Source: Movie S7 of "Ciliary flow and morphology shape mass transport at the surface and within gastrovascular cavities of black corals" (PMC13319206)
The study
The authors compare two black coral species from Gran Canaria, the bushy Antipathella wollastoni and the whip-like Stichopathes sp. They use high-speed video, particle tracking and oxygen measurements to study how colony shape and cilia relate to transport of water, particles and solutes, outside and inside the colony.

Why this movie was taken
It looks inside the colony, at the gastrovascular cavities of A. wollastoni. A living fragment of about 1 cm, with no inhibitor mentioned, lies in seawater in a thin chamber on a glass slide under a transmitted-light microscope. There is one greyscale panel and no fluorescent label. The colony has a spiny chitino-proteinaceous skeleton inside the tissue; the paper gives spines of about 105 µm and a stem inner radius of about 120 µm for this species. The outer tissue layer is ectoderm and the inner one gastroderm. Small non-motile algae (Nannochloropsis, 2–3 µm) served as tracer particles. High-speed recordings were made at 420–720 frames per second; the rate and playback speed of this clip are not stated, and no clock or scale bar is visible.

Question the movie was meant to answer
Is there any movement of material inside the gastrovascular cavities, and if so, where and in what pattern?

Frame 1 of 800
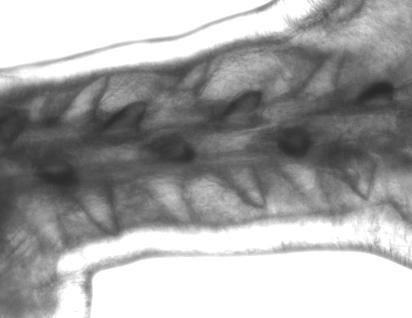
The living branch is a thin sleeve of tissue stretched over a rigid skeleton. The stem of chitin and protein runs along its middle as the dark, lengthwise-streaked axis. Its spines appear as tapering outlines where they project sideways and as dark knobs where they point more toward or away from us. Ectoderm faces the seawater, and gastroderm lines the gastrovascular cavities. The paler areas between the spines are probably thinner tissue or fluid-filled spaces, though one still frame cannot separate lumen from translucent wall. The widening tissue at both ends may lead into polyps or their tentacles.

In corals generally, these cavities digest food and connect neighbouring polyps, so nutrients, gases and wastes can be shared. Cilia on the gastroderm can drive that fluid; muscular contraction of the body wall is another possible pump. The experiment asks whether material moves here, and whether the spines shape its path.

The sleeve looks intact and relaxed around its spines. Fine hairs along parts of its margin are probably ectodermal cilia, while the thin line beyond the bright rim could be a mucus sheet or a transparent outer tissue layer. No tracer can be confidently identified inside, and circulation cannot be judged until successive frames show displacement.

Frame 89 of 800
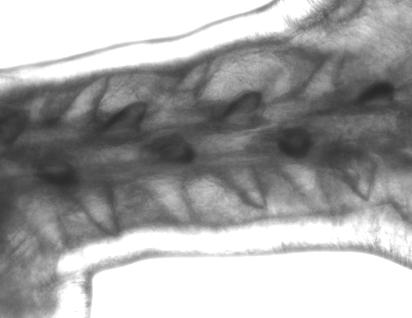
The gastrovascular cavities are carrying loose material in two directions at once, while the body wall stays almost still. On the lower flank, bodies near the outer wall travel past the spines toward the wider end. Others return toward the narrower end along a lane beside the stem. On the upper flank, one stream runs over the stem toward the narrower end, and most bodies in the large pale pocket drift the same way. At the wider end, material leaves along the stem side and comes back along the opposite side.

The bodies move relative to the rigid spines, bend round them and stay within the tissue sleeve, so this is fluid moving in a lumen and not tissue drifting through focus. The shaded patch at the far end of the large pocket stays put, although bodies pass across it.

Taking a spine as 105 µm, the lower outer lane advances roughly 5–8 µm per frame and the lane beside the stem about twice that. Most visible bodies look far larger than one 2–3 µm alga, so they are probably clumps, cells or debris. With no wall pumping, gastrodermal cilia are the likely driver, though none is resolved.

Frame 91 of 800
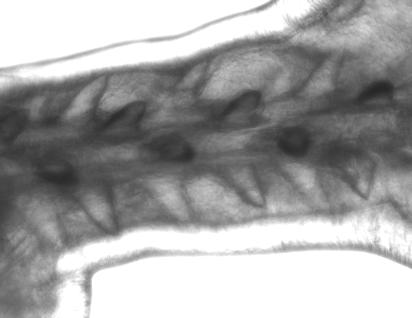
The whole branch is jolted between these two frames. Stem, spines and both flanks shift together by about 3 µm. Because the dead skeleton moves exactly as the living tissue does, this is a knock or vibration of the preparation and not a contraction of the coral.

The jolt explains why the fine speckle in the upper-flank pockets looks rearranged. It does not weaken the evidence for flow over the previous frames, when bodies travelled past spines that were themselves still. With the jolt taken out, bodies in the pockets and at the wider end are still present near where their streams would have carried them. Two frames are too few to add anything about direction or speed.

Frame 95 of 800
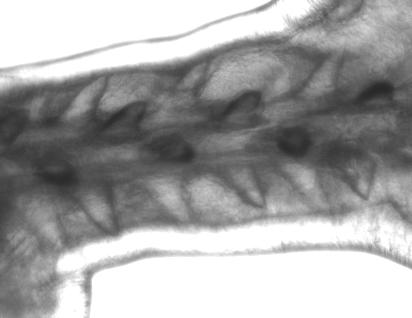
The branch settles back from its jolt, stem, spines and flanks together, by roughly 1 µm. Inside it the streams persist: a body in the large upper-flank pocket has moved on toward the narrower end, and clumps keep shifting in the lower-flank pockets and at the wider end. The rebound, not suspended material, accounts for the change in the fine speckle.

A jolt that leaves the internal stream running fits transport maintained by the gastroderm, and no squeezing of the wall accompanies it.

The clip's time base stays uncertain. At the study's recording rate of 420–720 frames per second, these four frames would last only 6–10 milliseconds. The lower outer lane, at about 5–8 µm per frame over the wider span, would then run at 2 mm per second or more, which seems fast for cilia in so narrow a space. The clip was therefore probably sampled more slowly, so I quote distance per frame and not per second.

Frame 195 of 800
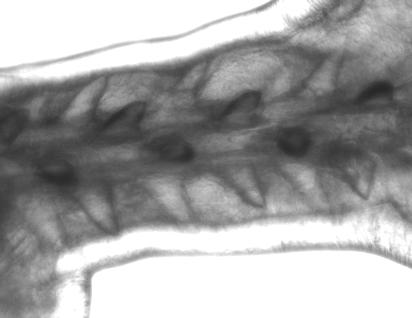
The cavities keep a steady two-way circulation going. On the lower flank, bodies by the outer wall move toward the wider end while others run back beside the stem toward the narrower end, so the two lanes close a loop around the spines there. At the wider end, outgoing and incoming streams slide past each other.

On the upper flank, material crosses the large pocket toward the narrower end and continues past the next spine into the neighbouring space, so the interspinal pockets are connected. A thinner stream follows the stem in the same direction. Around the pale spine nearest the wider end, small bodies move both ways, including up along the spine at about frames 165–190. The grains at its foot at frame 195 belong to this traffic.

The spines hold their positions, so they probably act as baffles that fluid must pass round. The sleeve narrows by only a fraction of a percent and does not pulse, which fits ciliary driving better than muscular pumping. The shaded patch in the large pocket still stays where it is. A single 2–3 µm alga would span only about one pixel, so the bodies I can follow are probably larger.

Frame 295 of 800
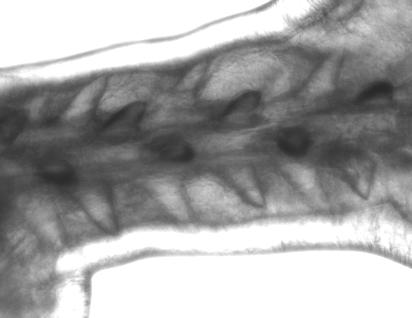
Loose material streams across the pale spine nearest the wider end, and it can now be followed. The mottling around frames 217–237 is a group of rounded bodies sliding over or under the spine; one leaves toward the wider end by about frame 243. The cluster near frame 278 moves down toward the spine's foot, while smaller bodies beside it head from the large pocket toward the wider end. A larger mass enters the wider end around frames 273–285.

From the pale spine another stream turns along the stem and runs toward the narrower end. The lower flank keeps its two opposed lanes. In the large pocket the drift is weak and at times reversed, so transport there is less steady than in the lanes.

The spine's edges stay fixed while bodies pass, so tissue moving through focus does not explain this. The sleeve narrows very slowly and shows no pulse. Gastrodermal cilia therefore remain the likely driver, by inference.

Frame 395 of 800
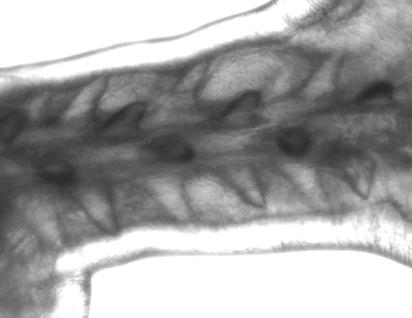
Material both recirculates locally and passes on from pocket to pocket. A rounded body enters the far end of the large upper-flank pocket from the pale-spine side around frame 307. It curls inward and down toward the stem by about frame 319, then turns and heads back across the pale spine toward the wider end by frame 339. That is a small eddy in the space between two spines.

A different body near the pocket's opposite end at frame 345 is in transit. It crosses the pocket toward the narrower end from about frame 341, passes the next spine around frame 350, and reaches the neighbouring space by frame 357, covering a spine's length in about ten frames. Exchange between pockets is therefore real here, although some of the fluid turns back.

On the lower flank the outer lane still runs toward the wider end and the inner lane returns beside the stem. The shaded patch at the pocket's far end is fixed tissue or lodged material, with bodies passing across it. The spines do not move and the wall does not pulse, so gastrodermal cilia remain the likely driver.

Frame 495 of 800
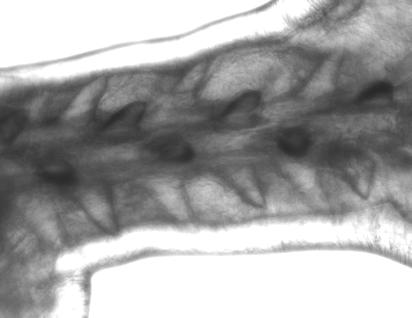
Flow in the large upper-flank pocket reverses for a while. Bodies first travel toward the narrower end, but around frames 440–480 a diffuse mass and then a compact body move the other way, toward the pocket's far end.

There they meet the local eddy. The dark body seen around frame 462 came in from the pale-spine side near frame 453. It curls down toward the stem by frame 477, then turns back toward the wider end. It repeats the path taken by a body near frames 307–339, so this end of the pocket is a standing recirculation zone visited by successive bodies. By about frame 490, small bodies reach the neighbouring pale spine, and one begins to cross it toward the wider end.

Elsewhere the pattern is unchanged: opposed lanes on the lower flank, a stream along the stem toward the narrower end, and outgoing and returning streams at the wider end. A reversal without any squeeze of the wall suggests that neighbouring ciliary streams compete in the pocket. A changing load of clumps, or a deeper layer of flow coming into focus, could look similar.

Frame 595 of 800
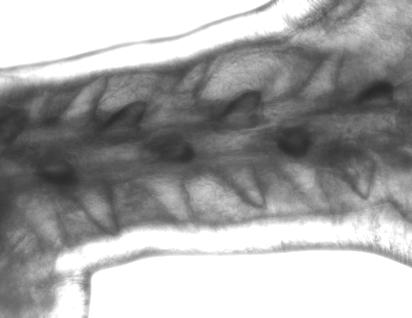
Gastrovascular fluid clears the bodies beside the pale spine by carrying them away in different directions. One of those seen at frame 495 crosses the spine and leaves toward the wider end by about frame 511. Another sinks along the spine's inner side toward the stem. The mottling near frame 562 is a rounded body on the spine that slips to its foot by about frame 571. Material then runs from that region along the stem toward the narrower end, so the spine's foot is a place where streams divide.

On the lower flank, a body sweeps along the outer lane past more than one spine's length toward the wider end around frames 491–509. Others come back along the inner lane near frames 557–575. Clumps linger and turn in the pocket between the two lanes around frames 545–570.

The shading at the far end of the large pocket stays fixed, so it is probably a fold or wall. The sleeve keeps narrowing very slowly without pulsing, which again leaves gastrodermal cilia as the likely driver, though none is resolved.

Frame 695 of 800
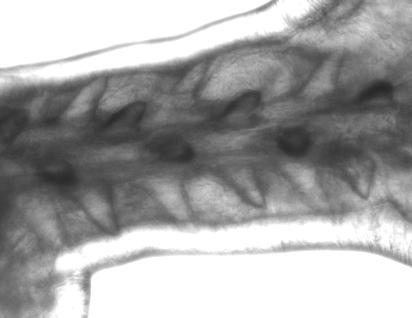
Opposed streams are carrying clumps past each other at the wider end, as they have from the start. The soft dark mass above the dark spine is moving: it lies nearer the narrower end around frame 635 and slides outward along the spine by frame 649. Meanwhile other dark bodies come inward along the opposite side. A polyp or tentacle base probably lies there, so this would be exchange between polyp and branch.

In the branch, a clump leaves the large upper-flank pocket around frames 635–651 and passes the next spine toward the narrower end. Two bodies follow one another along the inner lane of the lower flank, beside the stem, toward the narrower end. The outer lane there runs the other way.

The mass is much larger than a single alga, so a mucus-bound clump or the coral's own debris is more likely. The curved border in the large pocket keeps its place and changes only as bodies cross it, which fits a standing fold. The wall shows no pumping, so gastrodermal cilia remain the likely driver.

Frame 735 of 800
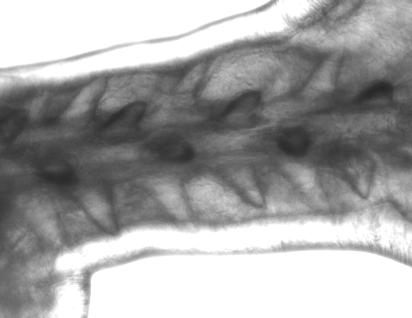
The same two-way transport continues, with no new phase. In the large upper-flank pocket, bodies come in at the far end and drift toward the narrower end. The mottling on the curved border by frame 735 is these bodies crossing it, so the border itself need not have changed. Others cross the pale spine toward the wider end around frames 707–723, and a thin stream runs along the stem the opposite way.

On the lower flank, material in the outer lane moves quickly toward the wider end. Near a spine some of it turns up toward the stem, and bodies then run back along the inner lane toward the narrower end. That turn, around frames 703–729, shows how the two lanes join into a loop.

The spines keep their positions and the sleeve only narrows imperceptibly, so neither bending nor pumping accounts for the traffic. Ciliary driving by the gastroderm fits best, though the cilia themselves are not seen.

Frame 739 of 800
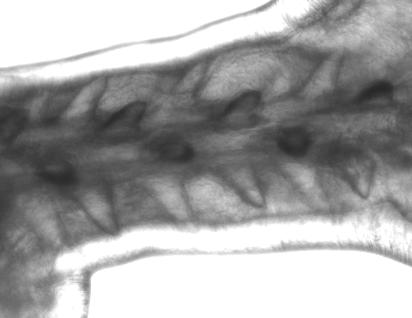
The branch is jolted again, more gently than at frame 89. Stem, spines and flanks shift together by about 1–2 µm, so this is not a contraction. It also explains the change in fine speckle and in the crispness of the stem streaks.

The internal streams run on through it. A body in the large upper-flank pocket moves a few tens of micrometres toward the narrower end, and another shifts across the pale spine toward the wider end. As the first body moves off, the smooth curved boundary at the pocket's far end shows again, which supports a standing fold or wall that bodies merely cross.

Four frames are therefore enough to show transport here, once the shared jolt is set aside.

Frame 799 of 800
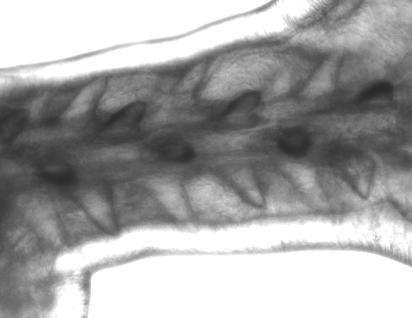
The cavities are still circulating as the movie ends. On the lower flank, bodies keep moving along the outer lane toward the wider end. In the large upper-flank pocket the traffic is mixed: one body heads toward the far end around frames 751–765, and several later ones drift toward the narrower end. Material lifts off the stem near the wider end and rises past the pale spine around frames 757–771. A small stream along the stem toward the narrower end is plain again after frame 783.

The curved shading at the large pocket's far end keeps its place, as a standing fold or wall would.

Over the whole recording the sleeve has narrowed steadily by about 2% in its narrower half, both flanks drawing toward the stem. It never pulsed, so this slow narrowing cannot drive streams that run in opposite directions at the same time. Gastrodermal cilia are the best explanation. No inhibitor was used here, so that remains an inference.

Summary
The branch is a sleeve of ectoderm and gastroderm over a rigid, spiny chitin-protein skeleton. Its gastrovascular cavities carry loose material throughout the movie, in two directions at once. On the lower flank, an outer lane runs toward the wider end and an inner lane returns beside the stem, about twice as fast. On the upper flank, material crosses the large pocket mostly toward the narrower end, with reversals, and a thin stream follows the stem the same way. At the wider end, outgoing and returning streams pass each other.

The bodies move relative to fixed spines, bend round them and stay within the sleeve. Most look larger than one alga, so they are probably clumps, cells or debris. Brief jolts near frames 89–99 and 737–745 moved skeleton and tissue together and are not biological. The wall never pulsed. Gastrodermal cilia are therefore the likely driver, though none was seen beating inside and no inhibitor was used.

In stony corals, dye studies likewise show fluid circulating through the shared coelenteron and canals between polyps [PMC8466926].

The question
Yes, material moves inside the cavities. It moves in the pockets between spines on both flanks, over the stem, and in the wider end, and the pattern is bidirectional with local recirculation. Neighbouring pockets exchange material: a body crossed the large upper-flank pocket and passed the next spine toward the narrower end around frames 341–357. Some fluid turns back instead: bodies entering that pocket's far end near frames 307 and 453 curled toward the stem and returned toward the wider end.

Taking a spine as 105 µm, the lower outer lane advances about 5–8 µm per frame and the fastest bodies roughly twice that. Speeds per second cannot be given, because the clip's rate is not stated. The view is a projection, so lanes that look side by side could lie at different depths. Little movement shows in the narrow end, but the tissue is darker there and slow flow would be missed.

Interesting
1. The spines may act as baffles. The two lanes of the lower flank close a loop round them, and the eddy in the large pocket sits between two of them. Alternatively, patches of cilia beating in opposite directions could set the lanes, with the spines only in the way. I am sure of the lanes, not their cause. Mapping cilia and beat direction on the gastroderm, and repeating the tracking with a cilia inhibitor, would separate these.

2. The sleeve narrows steadily by about 2% in its narrower half, both flanks drawing toward the stem while the spines hold. This could be slow muscular contraction, fluid loss from the cavities, or a change in the chamber. I am confident of the narrowing, not of its cause. Longer recordings with and without a muscle relaxant would test it.

3. A thin line runs outside both flanks, separated from the darker tissue by a clear band. On the upper flank it moves inward with the tissue margin, so the two are probably coupled. The band could be transparent ectoderm, a mucus-bounded layer, or water ending at a meniscus. Membrane and mucus stains with optical sections would decide.

